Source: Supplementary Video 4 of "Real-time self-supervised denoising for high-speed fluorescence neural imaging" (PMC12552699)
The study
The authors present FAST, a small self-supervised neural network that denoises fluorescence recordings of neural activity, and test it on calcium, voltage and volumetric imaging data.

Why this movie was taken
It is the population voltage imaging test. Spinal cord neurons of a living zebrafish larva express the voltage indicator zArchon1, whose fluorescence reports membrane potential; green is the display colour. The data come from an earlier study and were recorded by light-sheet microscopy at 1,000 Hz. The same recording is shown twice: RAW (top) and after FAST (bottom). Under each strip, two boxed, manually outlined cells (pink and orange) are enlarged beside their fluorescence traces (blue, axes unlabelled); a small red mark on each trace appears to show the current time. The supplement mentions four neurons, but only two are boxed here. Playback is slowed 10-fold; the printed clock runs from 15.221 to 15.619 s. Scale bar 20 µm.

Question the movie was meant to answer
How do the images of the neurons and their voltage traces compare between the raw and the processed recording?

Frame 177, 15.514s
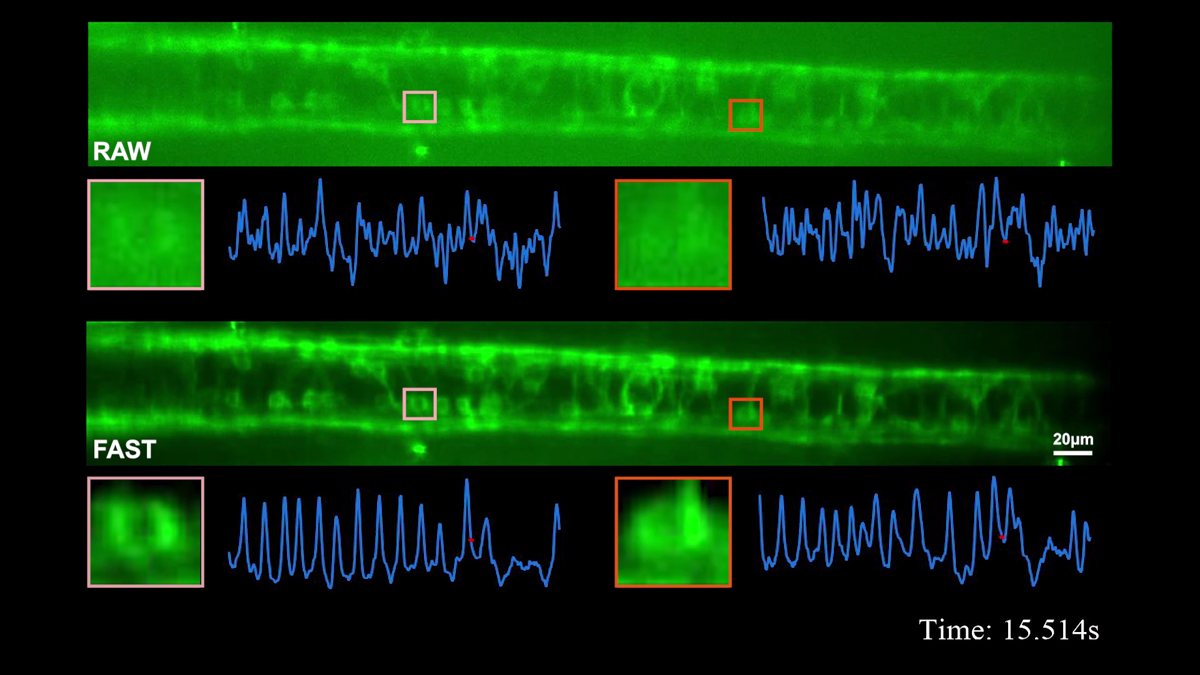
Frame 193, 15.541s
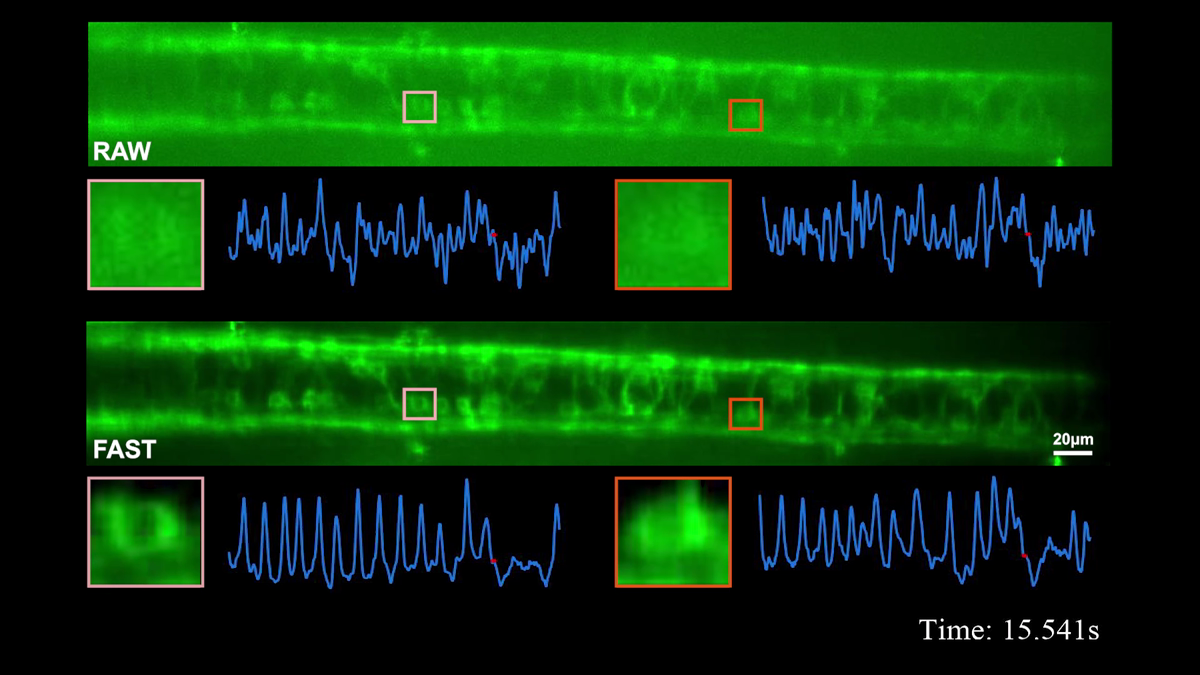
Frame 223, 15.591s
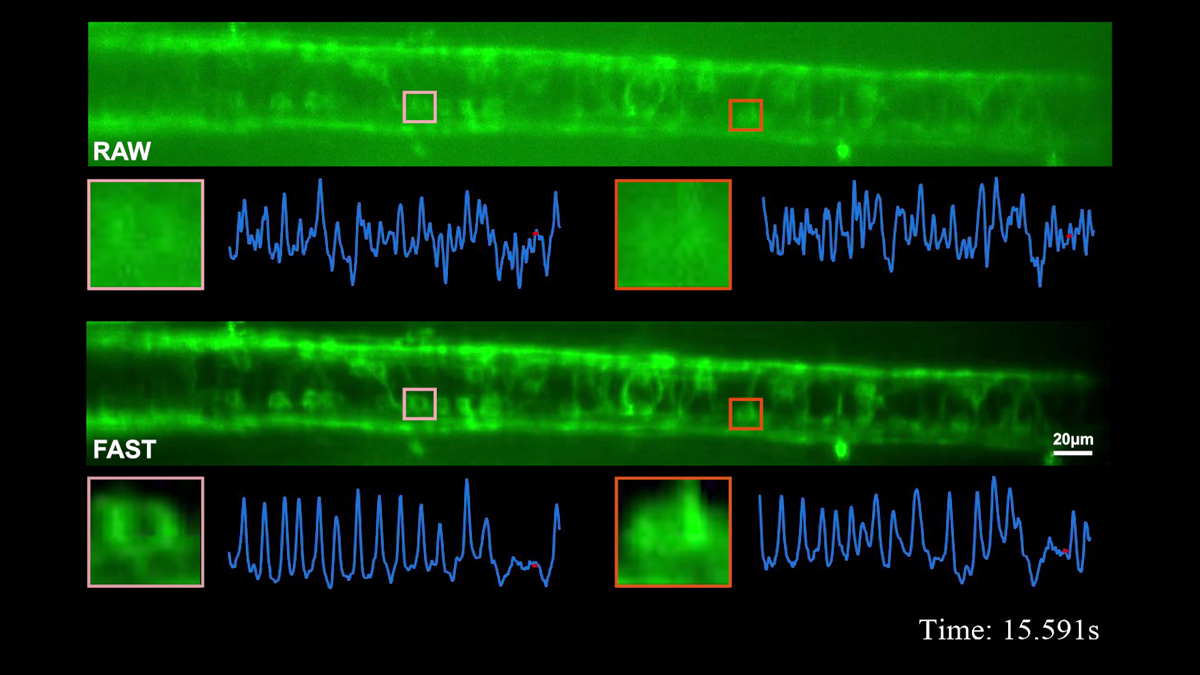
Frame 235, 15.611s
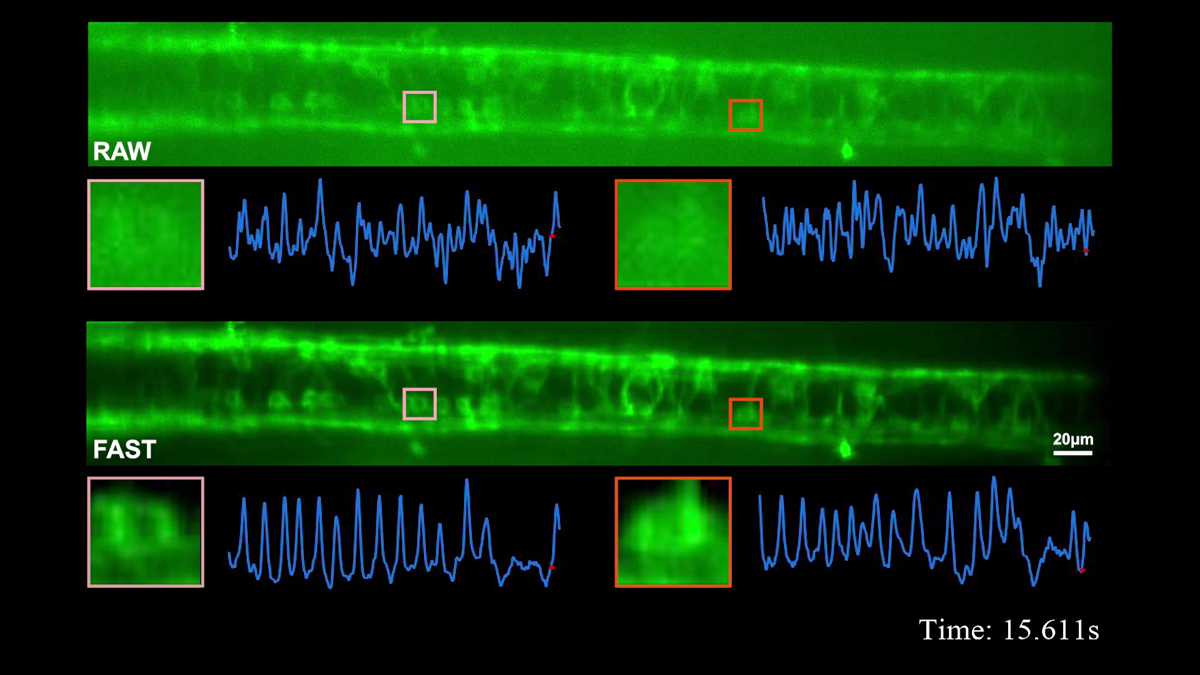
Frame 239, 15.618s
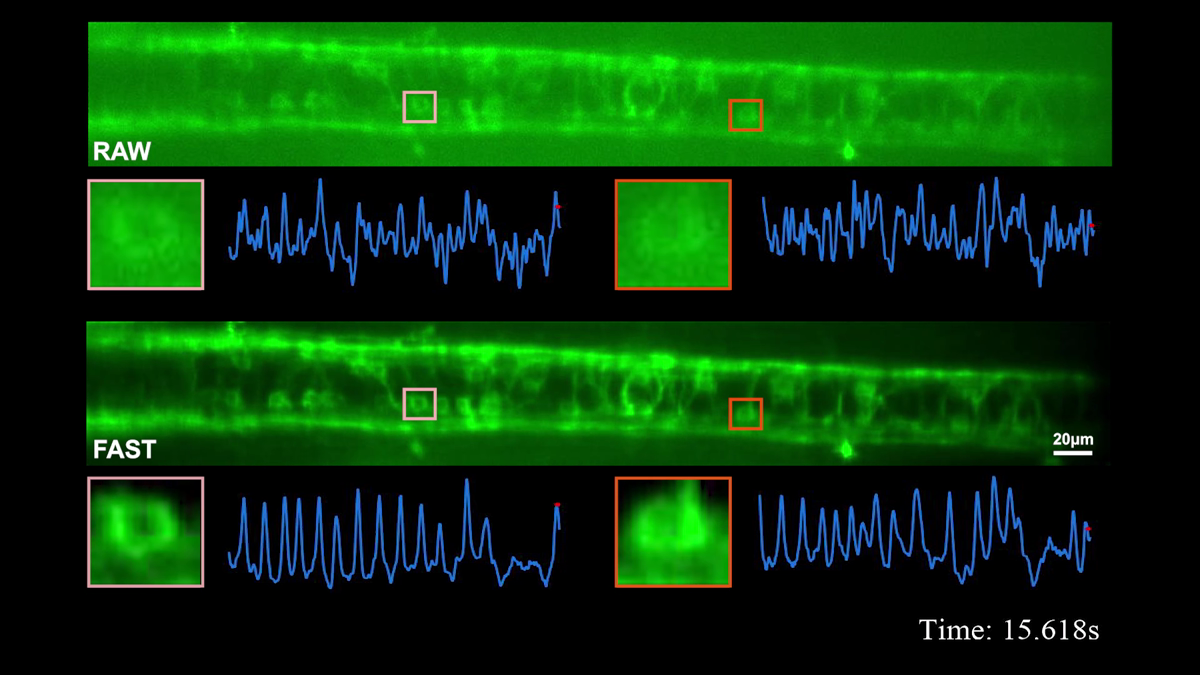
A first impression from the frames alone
Population-wide pause: labelled neurons stop cycling together and settle below their earlier troughs for about 50 ms. Frames and notes: from about 15.53-15.54 s the boxed and many unboxed cells dim within a few milliseconds, fluctuate much less until about 15.594 s, then resume, in both RAW and FAST. Unlabelled background stays steady, which argues against a light-source change. Established: tadpole swim interneurons ride on a sustained depolarisation during swimming. Inference: a tonic depolarisation shared across the cord was withdrawn, and rhythm and tonic drive switched off together. The pause lasts only about two swim cycles, so it could be a brief interruption inside one episode rather than a normal gap between bouts. Pink's extra dimming may be partly local.

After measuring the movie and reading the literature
Rhythmic spinal neurons dim and fall quiet together
Once in this 0.4-second recording of a living fish larva, 20 measured rhythmic spots in the spinal cord nearly all became quieter and dimmer for some 30 to 50 thousandths of a second, probably because one swim bout ended, although a short break inside a bout cannot be excluded.

Whether this pause marks the end of a swim bout cannot be tested here: there is no motor nerve recording, and only one pause, in one fish recording, is shown. What can be tested is whether the cells really go quiet and dim together.

They do, with limits. In raw pixels, 20 of 20 rhythmic patches (pink excluded) are dimmer during the pause than in every mid-bout block, and none of the 20 crosses half of its usual spike height for about 38 ms. Fluctuation about halves, and in 14 of 20 it is lower than in any earlier window. Tissue outside the cord is steady to about 0.1%, the image does not move, and the dimming is about three times larger in rhythmic than in non-rhythmic regions of equal brightness. This favours voltage over a lamp or focus change, although a pure axial shift was not tested separately.

The first reader's wording is too strong. Half-drop times spread over about 35 ms. Six of 20 patches still fire during the first part of the pause, two of the 20 barely step, and two weaker patches left out of the count do not fall below their late troughs. Eleven of 20 fall below the lowest point of the first 25 frames. The pink cell is partly confounded by lasting local brightness changes.

My preferred cause is that one bout ended and another began. The level ramps up at the start of the movie, longer traces in the paper show a quieter stretch before the window and spikes after it, and whole-cell work shows tonic excitation and tonic inhibition lasting as long as a swim episode. But three measurements go against it. The pause is lower than the opening level in 12 of 20 patches. The link between rise and drop weakens when measured independently, and is not significant after normalising. The level recovers 97% within the last frames, faster than the opening ramp. I therefore give bout end 0.55 and a break within a bout 0.35. Loss of excitation and added inhibition cannot be told apart.

The paper plots the silence in Fig. 3i without comment in the passages read; the review file shows the same panel. The step is absent from the four printed movie traces, although the inset pixels do fall, only slightly for orange. Baseline correction is the likely reason, but that is inferred. The primary zebrafish study was not readable, so the step may already be known. What remains new among papers I opened is one such gap seen in 20 patches at once.

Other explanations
1. Interruption within one continuing bout: 0.35. For: short gap; 97% level recovery within about 20 ms of resumption; 17 of 20 patches cross half-height in frames 223-240. Against: staggered stopping over ~35 ms. Needs ventral root recording.
2. Other neural state change (for example a manoeuvre or change of speed): about 0.05, untested.
3. Optical cause for the population drop (light source, axial focus): about 0.05 together. Against: flat background, XY fixed, no cord block brightens, step follows rhythmicity. For: sharpness dips from about 18.2 to 16.9, though to near the opening value 17.2; least rhythmic cord blocks also dim slightly. A purely axial shift was not independently tested.
4. FAST artefact: <0.01, same in RAW.
Not exclusive with 1: active inhibition or after-hyperpolarisation contributing, 0.35. For: pause below the opening level in 12 of 20 by >2 SE. Against: opening frames may already be depolarised. Loss of excitation versus added inhibition cannot be separated here; tonic inhibition also lasts the episode.
Local: moving bright bodies and shadow explain part of pink's drop.

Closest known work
Nearest opened: PMC11407768, whole-cell larval zebrafish V2a recordings; tonic inward and outward currents last the whole swim episode under fast rhythmic currents, with further episodes following intermittently. Same: slow drive tied to the episode. Different: electrode recordings with ventral root, not a simultaneous optical population. Left as new: one gap seen as a level step in 20 patches at once.
PMC13016137 (opened): review describing zArchon light-sheet imaging of glutamatergic spinal neurons in fictive swimming; oscillating and non-oscillating cells. No level step in gaps in the passages read.
PMC8989672 (Böhm 2022; not readable) may already show it. Xie et al. 2021, named as data source, not found by search. PMC3424096 not readable.
PMC10555843 (opened): zebrafish zArchon1 data and moving-average baseline correction; such correction could hide a slow step (inference).
PMC4183566 (opened): proposes hindbrain drive maintains episodes and a spinal mechanism ends them.
PMC8966775 (opened): fictive swimming 20-60 Hz; mentions sequential bouts with short inter-bout intervals.
PMC11538346 (opened): volumetric spinal voltage imaging, oscillations likely fictive swimming.
PMC6401594 (opened): tadpole dINs show tapering depolarisation for several seconds after swimming stops, unlike the rapid fall here.
PMC8970435, PMC7029186 (opened): nothing decisive in passages read.

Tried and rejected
Light-source change, XY drift and denoising artefact: rejected. Focus shift: unlikely, not independently tested axially. Simple return to the opening level: rejected as a full account (12 of 20 lower by >2 SE). Rise-drop correlation of a check: partly a shared-term effect; weaker on independent windows and not significant when normalised. Head-to-tail order: none found (a check rho -0.16, p 0.49; a check rho -0.10, p 0.67). Order by image height: not significant (rho 0.33, p 0.15). Left-right grouping by phase: no clean grouping (PC1 21%, PC2 16%). The automatic 76.6 ms last-to-next-peak gap is longer than the shared quiet period, because cells stop at different times and the peak finder misses late peaks; not used. Low-amplitude patches, chiefly at x>940 and above the cord, were excluded by an amplitude cut, and three others by hand (x138, x321, x212 y42); x138 and x212,y42 are patches that do not fall below late troughs (+1.31, +1.07 grey units), which also speaks against 'all cells'.

